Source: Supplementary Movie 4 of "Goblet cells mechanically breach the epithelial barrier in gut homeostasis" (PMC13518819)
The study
The authors ask how goblet cells, the mucus-producing cells with a round apical outline, fit mechanically among the polygonal absorptive enterocytes of the small intestine, using mouse tissue, organoids, force perturbations and modelling.

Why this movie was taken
It is one of three laser-ablation movies, each cutting a different class of junction. Here the cut is at a goblet cell–enterocyte (G–E) junction; the companion movies cut enterocyte–enterocyte junctions next to, or one neighbour away from, a goblet cell. The tissue is a living slice of intestine from a mouse whose own non-muscle myosin IIA is tagged with GFP (grey), which shows the actomyosin at the adherens junctions. Single panel, apical surface seen face on. One image per second for about 1 min (clock in min:s); the cut is made 5 s after the start with an 800 nm laser. Scale bar 10 µm by the caption, although the pixel size in the methods would suggest about 5 µm, so the scale is unsure.

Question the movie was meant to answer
How do the cut junction and the surrounding cells behave after the cut, and what does this say about tension at that junction?

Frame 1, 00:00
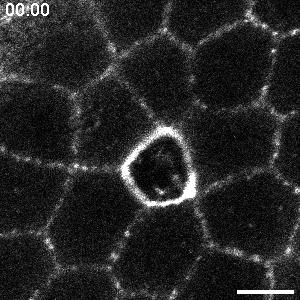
The intestinal epithelium here is a sheet of absorptive enterocytes with one mucus-secreting goblet cell set among them, seen at the level where adherens junctions join their apices. At these junctions, non-muscle myosin IIA pulls on actin filaments coupled to cadherins, so each cell border bears a tension that its neighbours must balance.

Before the cut, the goblet cell is encircled by a continuous, dense myosin IIA belt, while the enterocytes share thin, beaded borders with far less myosin. The enterocytes around it also border each other, and those borders stay dim, so the enrichment is specific to contact with the goblet cell. Light microscopy cannot say how much lies on each side, since enterocytes could also load myosin only where they face it. The goblet apex is smaller than its neighbours' and a rounded polygon, with blunt corners where enterocyte borders meet it, fairly straight sides between some of them and a particularly dense patch at one corner. That shape fits a contractile ring tugged outward at these points. A few myosin clusters also lie within its apex.

Abundant myosin suggests high tension but does not prove it, because motors can be inactive or pull against a scaffold that is anchored along its length. The laser will sever one goblet–enterocyte junction: fast separation of its ends would reveal stored tension, with speed also depending on local drag.

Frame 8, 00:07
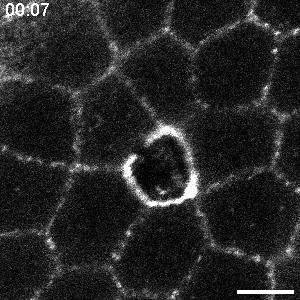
The goblet cell's myosin IIA belt has been severed along one enterocyte-facing side, yet the junction has not sprung open. The break appears abruptly at 00:05 with two blunt stumps about 2.6 µm apart by the scale bar. Over the next two seconds it does not measurably widen, and the two corners where enterocyte borders meet the cut side stay about as far apart as before. The rest of the belt keeps its shape, and the surrounding enterocytes only drift slightly with the whole sheet.

The missing stretch may therefore be mostly material the laser destroyed or bleached, perhaps with retraction too quick to resolve at one image per second. If the actomyosin was truly cut, the muted early recoil argues that this myosin-rich junction carried little net tension that a local cut could release. Pressure from the goblet cell's contents and enterocyte pull would both load an intact belt, so they are poor explanations; weakly engaged motors or a belt anchored along its length fit better. High drag or stiff links to the remaining cortex could also slow the corners, so later frames matter.

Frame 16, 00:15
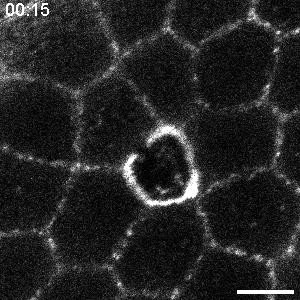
The severed goblet cell belt stays open but almost still through ten seconds after the cut. The stumps keep essentially the same spacing, the two flanking corners do not separate measurably, and the rest of the ring keeps its rounded outline. A tense junction with little drag would have opened by now. Slow drag is not excluded, however: in the companion cut at an enterocyte junction one neighbour away from a goblet cell, the corners also hold still for about ten seconds before they begin to part. So the stillness fits either low releasable tension, elastic support from cortex and adhesions still joining the corners, or a tissue that yields slowly.

Myosin IIA has not visibly refilled the gap, and the stumps do not brighten, so no contractile repair is evident yet. Myosin exchange at junctions has both second-scale and minute-scale components in fly epidermis (PMC10022687), so the persistent gap does not by itself rule out bleaching with some of the actin network left intact.

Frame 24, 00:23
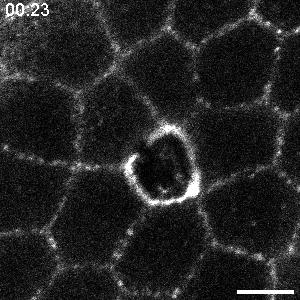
The cut goblet cell barely yields between 10 and 18 seconds after ablation, and a first faint myosin IIA change appears beside the break. The flanking corners move about 1% further apart, but the spans between other goblet corners lengthen by a similar amount, so the apex as a whole looks slightly wider rather than the cut side springing open. The change coincides with a small shift of the whole field around 00:16–00:18, and a slightly different optical plane through a bulky cell could produce it.

The surviving myosin IIA belt does not shorten and draw its free ends back around the apex. Either it pulls only weakly, or cadherin adhesions and membrane-linked cortex anchor it along its length so that a local cut cannot unload the rest.

The break itself stays empty. On its enterocyte side, though, roughly 1.4 µm outside the former belt line, a faint myosin IIA band begins to brighten between the stumps. It could be early recruitment by the enterocyte's cortex, or the goblet cell's edge pushed slightly outward through the gap; the shift in plane may also contribute. Incomplete severing with bleaching also remains possible.

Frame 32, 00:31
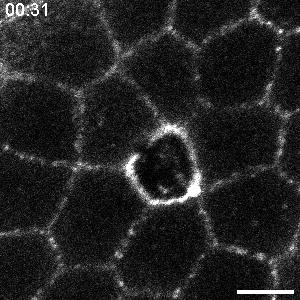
A faint myosin IIA band now bridges the break on its enterocyte side, brightest at about 00:26–00:30, when it is about a fifth above its level just after the cut. It lies outside the line of the old belt, while the break itself stays as dark as cytoplasm, so this is not the original belt rebuilt. The attacked enterocyte may be assembling a little myosin on its remaining cortex, or the goblet cell's edge may bulge slightly outward behind a thin new border; a membrane marker would be needed to tell. A small earlier change of optical plane could have exposed part of it.

The goblet cell and its neighbours remain close to mechanical balance 26 s after the cut. The flanking corners are only about 1.5% further apart than before, against 0.3% for the sheet, the apex keeps its outline, and the connected enterocyte borders do not slacken. That allows at most a small, slow recoil. It fits little releasable tension along this side, or a residual cortex and adhesions that carry the load.

Neither stump draws across the gap. The empty belt line leans modestly toward loss of the actin scaffold that would recruit myosin, but slow turnover in this dense belt could look the same, so bleaching is not excluded.

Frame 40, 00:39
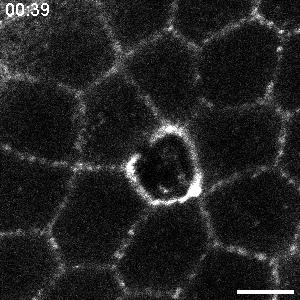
The goblet cell shows no clear recoil 34 s after the cut: its flanking corners have crept only about 2% apart, the enterocyte borders tied to them do not slacken, and the line of the old belt stays nearly as dark as the apex interior. The faint myosin IIA band on the enterocyte side of the break persists without strengthening, so any repair response remains weak.

The myosin IIA clusters within the goblet apex add one clue. They keep their places near the side of the belt opposite the cut, and none moves toward the gap or toward the surviving belt. In other epithelia, damage to a junction or cortex can draw actomyosin flows to the site, and an unbalanced pull would tend to drag such clusters along. Their stillness suggests that the goblet cell's apical cortex has been neither mobilised for repair nor visibly pulled out of balance, probably because it is anchored or under little net load. Clusters lying deeper than the cortex, perhaps among the mucus granules, would be less informative.

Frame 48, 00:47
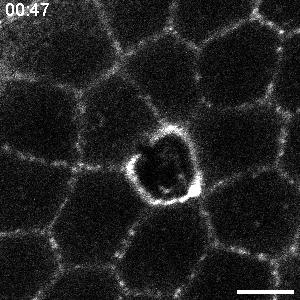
The goblet cell and its neighbours show no resolvable new change between 34 and 42 s after the cut. The flanking corners stay about 2% further apart than before the cut, and the apical myosin IIA clusters stay where they were, so no strong delayed recoil has followed the muted early response.

Along the old belt line, neither cell has restored even the thin myosin IIA border that enterocytes share with one another. That line stays at least as dark as the enterocyte's cytoplasm, so the laser probably removed or bleached the junctional myosin on both sides. The faint band just outside it holds steady, clearly above cytoplasm but well below an ordinary enterocyte border; if it is recruitment, it is weak. Freely diffusing myosin should mix back within seconds, so the limiting step is more likely assembly into filaments on junctional actin than supply. That would fit lost actin or weak local RhoA signalling, neither of which is labelled here. Slow turnover after bleaching remains possible.

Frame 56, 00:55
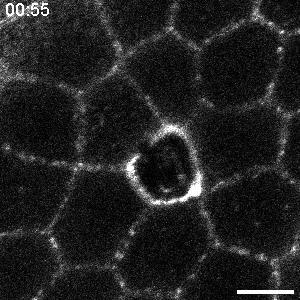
The goblet cell and its enterocytes have not visibly moved further or rebuilt the belt 50 s after the cut. The corners beside the gap remain within about 2.5% of their original spacing, the rest of the belt stays rounded, and the old belt line gains no myosin IIA. The faint band on the enterocyte side fades no faster than the general bleaching.

The goblet apex has now kept its shape for most of a minute with an interrupted belt, so it may not depend on that belt being continuous. Goblet cells are known from other work to hold their mucus granules in a stiff cup, the theca, rich in microtubules and keratin filaments. Such a scaffold, if coupled to the belt, could carry load past the break and limit recoil even where the myosin is contracting. That is a guess, since only myosin IIA is labelled. It does mean that, if the load-bearing actin was cut, the muted recoil shows little releasable tension at this junction without telling whether the motors are weak or their pull is borne by anchorage. Incomplete severing remains possible, and the companion enterocyte–enterocyte cuts are the needed comparison.

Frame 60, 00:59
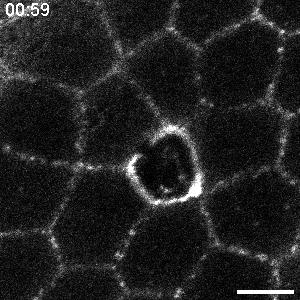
The goblet cell ends the recording, 54 s after the cut, close to the mechanical state it reached within the first seconds. The corners flanking the break are about 2.5% further apart than before, where the sheet itself stretched about 0.5%; the apex stays rounded, and the neighbouring enterocytes neither retract nor crowd into the break. Myosin IIA has not rebuilt the belt or gathered at its ends. The longer stump has instead lost about a third of its signal, more than the rest of the belt or the enterocyte borders, so myosin may be leaving that free end. Only the faint band on the enterocyte side of the break hints at a response within this minute.

If severing was complete, this dense myosin belt apparently stores little tension along its length that a local cut can release. It may act more as a stiff, anchored rim than a taut cable, which is a guess, and weak motors remain possible. In the companion movies, the enterocyte junction next to a goblet cell parts by about 1.4% and the one a neighbour away by about 5%, both slowly. That agrees with modest tension near this goblet cell, but one cut of each kind cannot establish a ranking; membrane and actin labels would test for bleaching.

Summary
The intestinal sheet joins its cells at apical adherens junctions, where myosin IIA pulls on actin and neighbours balance each border's tension. Before the cut (00:00), the goblet cell carries a dense, rounded myosin IIA belt, while enterocytes meet along thin, beaded borders. At 00:05 the laser interrupts the belt on one enterocyte-facing side, leaving two blunt stumps about 2.6 µm apart by the scale bar.

The flanking corners do not part through 00:15. They then creep to about 2.5% beyond their original spacing by 00:59, where the sheet stretches about 0.5%. Part of this is a slight widening of the whole goblet apex at 00:16–00:18, when a small shift of the field suggests a changed optical plane. The apex stays rounded, the remaining belt does not draw back, and attached enterocyte borders do not slacken. The belt is not rebuilt and the stumps gain no myosin IIA. A faint band does brighten on the enterocyte side of the break from about 00:17, peaks near 00:26–00:30 and persists.

The belt thus behaves less like a taut cable than a stiff or anchored rim, though that is inference. Anchorage by adhesions, cortex or the goblet cell's internal cytoskeleton could hold it in place.

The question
The movie answers partly. Comparing 00:00 with 00:15 shows that the cut goblet–enterocyte junction opens a lasting myosin gap without measurable recoil of its corners. The frames at 00:31, 00:47 and 00:59 allow only a small, slow recoil and show no apex collapse or neighbour movement. If the actin was truly severed, this junction released little tension despite abundant myosin IIA.

The same measurement finds about 1.4% opening at the companion enterocyte junction next to a goblet cell and about 5% at the one a neighbour away, both developing over tens of seconds. A goblet–enterocyte junction no tenser than its surroundings fits this, but one cut per class cannot rank them; replicates are needed. Myosin alone also cannot separate cutting from bleaching, one image per second can miss the fastest recoil, and stiff anchorage can hide tension.

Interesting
The faint band lies about 1.4 µm outside the old belt line and rises by about a fifth, while regions outside the uncut belt do not. It may be myosin recruited by the attacked enterocyte or the goblet cell's edge bulging outward; the plane shift could contribute. The rise is measurable, its meaning uncertain; membrane and actin labels with z-stacks would decide.

The longer stump loses about a third of its myosin IIA signal by 00:59, against roughly 12–21% in the rest of the belt and 13% at enterocyte borders; saturation hides loss in the brightest parts, including the dense patch. Unloading at the free end could release myosin, but laser damage, bleaching or the plane shift may contribute. Uncut goblet belts in the companion movies dim by about 8% and 21%, so some fading is general. Confidence is moderate that this stump fades more, low as to why.

The densest belt patch lies where two enterocyte borders converge on the goblet cell, leaving one neighbour only a very short contact (00:00–00:59). Myosin may gather where neighbours exchange or where pull is focused. The location is clear, the meaning uncertain; hour-long imaging with a membrane label would show whether such contacts shrink.

Myosin IIA clusters in the goblet apex keep their places on the side away from the cut. They may mark an anchored apical cortex or deeper structures among mucus granules. Their persistence is fairly clear, their depth unknown; z-stacks with actin, keratin and mucin labels would locate them.

